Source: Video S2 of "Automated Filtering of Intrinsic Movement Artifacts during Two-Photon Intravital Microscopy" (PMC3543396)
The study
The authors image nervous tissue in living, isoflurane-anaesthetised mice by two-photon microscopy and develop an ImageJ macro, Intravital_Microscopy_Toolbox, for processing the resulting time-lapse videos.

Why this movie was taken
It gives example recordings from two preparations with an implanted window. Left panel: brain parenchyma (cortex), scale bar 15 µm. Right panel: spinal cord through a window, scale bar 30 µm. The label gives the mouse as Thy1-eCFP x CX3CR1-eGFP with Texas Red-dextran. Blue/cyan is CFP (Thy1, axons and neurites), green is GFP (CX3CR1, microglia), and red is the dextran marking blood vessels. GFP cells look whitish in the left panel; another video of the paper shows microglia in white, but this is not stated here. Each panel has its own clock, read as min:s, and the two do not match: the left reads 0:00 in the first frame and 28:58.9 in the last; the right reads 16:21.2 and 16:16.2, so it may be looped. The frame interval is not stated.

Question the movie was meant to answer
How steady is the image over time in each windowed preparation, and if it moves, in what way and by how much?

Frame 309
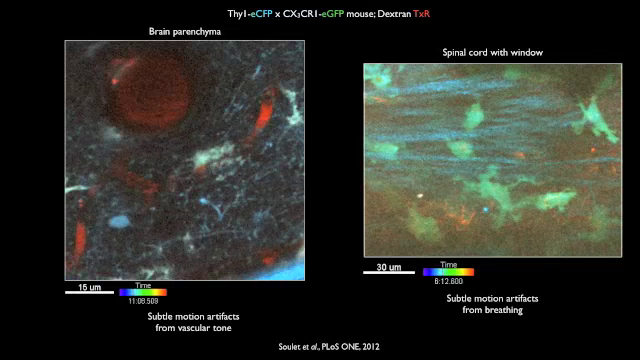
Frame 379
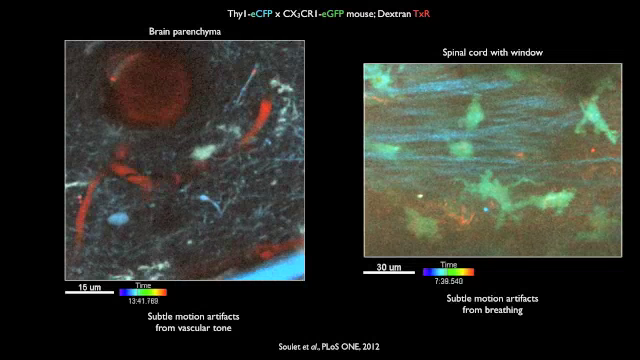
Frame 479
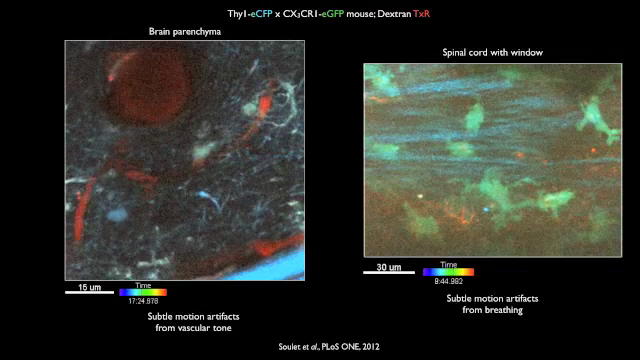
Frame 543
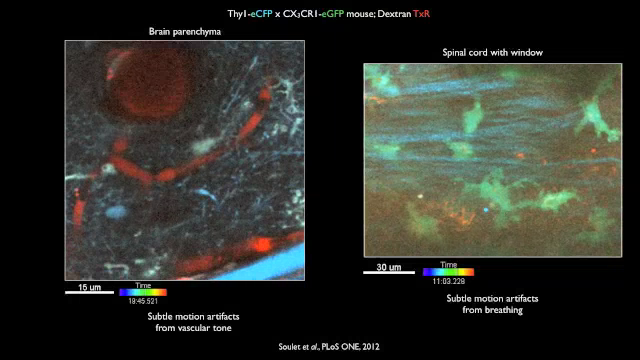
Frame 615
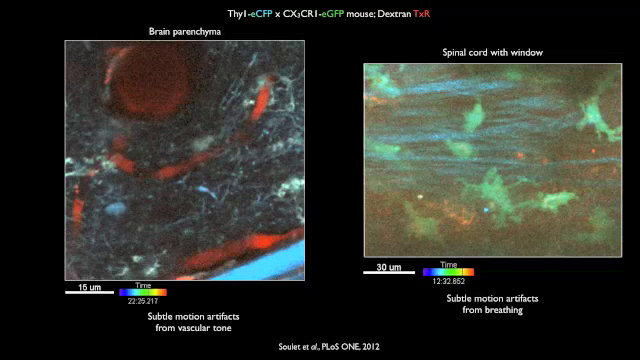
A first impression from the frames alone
The central GFP cell's projections repeatedly close into loops or cups. My notes called this branch turnover, but the shape recurs. The projection curls into a hook or ring near 5:00 (frame 251), a faint arch rises near 9:44 (frame 479), a looped pair of branches stands at 12:32 (frame 615), and a dark hole is enclosed again from about 14:00 to 16:00. Established: microglia and macrophages form phagocytic cups and ruffles, and microglial branches can end in engulfing pouches. Inference: the cell may be repeatedly sampling fluid or debris at the tract border rather than only extending and withdrawing branches. Fixed puncta make tissue motion a poor explanation.

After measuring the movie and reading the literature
A spinal immune cell's arms briefly enclose gaps
In a living mouse spinal cord, the short projections of one immune cell enclosed small dark gaps five times in sixteen minutes; two gaps clearly reopened, two blurred into the cell and one was still there at the end, and whether anything was taken in could not be tested.

What could not be tested comes first: there is no z-stack, no tracer and no null for branches that overlap by chance, and my search for internal vacuoles failed its positive control. Uptake is therefore open.

A GFP-labelled cell sits beside the axon tract in the spinal-cord panel. The first reader saw its projections curl into loops several times and suggested repeated sampling of fluid or debris.

The loops are there. After correcting 1-2 pixels of drift, I looked for dark pits enclosed by brighter cell. Five episodes appear in this one cell: frames 227-257, 313-337, 491-525, 547-663 and 737 to the end, lasting about 37, 30, 42, 143 and at least 77 s. The count is 5 for three averaging windows and ranges from 3 to 6 as thresholds change; three episodes survive every setting. Video S9, the same recording encoded separately, shows them too. Detrended hole depth does not follow fixed-spot brightness (r up to 0.17), though slow trends are shared (r = 0.47 with one spot). The reader's late 'hole' is two holes separated by an opening around frames 667-735.

Four of five sit at one notch, within about 1 µm. Two reopen: in the longest, rim green falls from 158 to 127 in about 30 s while soma and a neighbouring cell stay constant. Two blur into the cell body and could have sealed. One is still present at the end. No labelled cargo is evident, but unlabelled cargo would be invisible. In the first and longest episodes the centre is brighter than background, as a cup floor or blur would be. The behaviour is not special to this cell: 3 of 6 boxed cells meet the criterion, the upper-right one four times.

The paper uses the recording to show motion and filtering and does not mention loops or cups; the figures opened do not show this cell. The nearest work is PMC7250868: CX3CR1-GFP microglia in mouse spinal slices repeatedly form and retract claw-like cups over minutes, more after nerve injury. Only an in vivo, single-cell example is left as new.

I conclude that the observation stands for one cell, that the sampling idea cannot be judged, and that ordinary turnover of bending or cup-like protrusions is the best account (about 0.65), with crossing branches (about 0.3 for some episodes) and real cups still possible. No independent recording tested it.

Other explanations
1. Branches crossing at different depths, a false loop. About 0.3 for at least some episodes. For: no z-stack, coarse pixels, and the paper says window recordings still move in z. Against: rim joined to the cell for over 2 min in E4. Not excluded.

2. Phagocytic cups or macropinocytic ruffles (the reader's idea). About 0.25 that at least one of 5 completes uptake. For: size, minute lifetimes, repetition; raised floor in E1 (green 156 against 121) and E4; two unresolved endings. Against: 2 of 5 lose their rim and reopen; no labelled cargo seen (hole blue is 84-108 against 101-109 above; red is within about 8 levels). Unlabelled cargo and fluid cannot be seen.

3. Focus or breathing artefact. About 0.07. For: white punctum brightness drifts by about 20%; undetrended r = 0.47 with the red punctum. Against: detrended r is 0.17 or less; soma and neighbouring cell stay constant while E4 opens.

4. Noise or static texture. Under 0.03 for E1, E4 and E5; higher for E2 and E3, which drop out at stricter thresholds. The detector also flags static gaps, for example (458,140) for most of the film, so a gap alone is not a cup.

5. Wrapping a fixed unlabelled object. About 0.1. For: E1, E2, E4, E5 share one point. Against: green there rises to near cell level around frames 190 and 450.

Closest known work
PMC7250868 (opened, passages) is nearest: two-photon of CX3CR1-GFP microglia in adult mouse spinal cord slices. Claw-like phagocytic cups form and retract repeatedly, 3.1 per 30 min per control cell and 15 on the injured side, lasting on average 5.6 and 8.5 min from protrusion to full retraction; one example takes about 4 min. Same: reporter, organ, repeated minute-scale cup-like shapes that retract. Differs: ex vivo grey matter after nerve injury, volumes about 1 min apart; they counted whole protrusions and I count enclosed holes, so rates are not comparable.

PMC4553390 (opened, passages): zebrafish spinal microglia in vivo extend and retract bulbous processes over minutes without injury; cup-tipped protrusions engulf ablated neurons.

PMC11507850 and PMC8355319 (abstracts only): circular ruffles outline rings; colliding ruffles make macropinosomes, in other settings.

Left as new: only that one cell at a tract border in a living mouse does something similar, sampled every few seconds.

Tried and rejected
Vacuole search in the soma: deepest pit 5.9 over the whole film, but synthetic dips of 8, 15 and 25 levels gave only 2.4, 1.9 and 3.4, so the search cannot see a vacuole and its negative result is withdrawn. For the same reason the soma pit depth in a check is not used as a noise floor.
Right-arm ring near (525,178), frames 327-357: visible by eye but missed by the detector even with lighter smoothing; not counted, and it shows the detector misses small rings.
First pass without a rim rule flagged holes in every time bin because of fibre texture.
Cargo by colour: no clear excess, labelled cargo only.
Independent replication: S4, S8, S10 could not provide it.
Chance-overlap null: not run; no valid null for a moving cell from one plane.

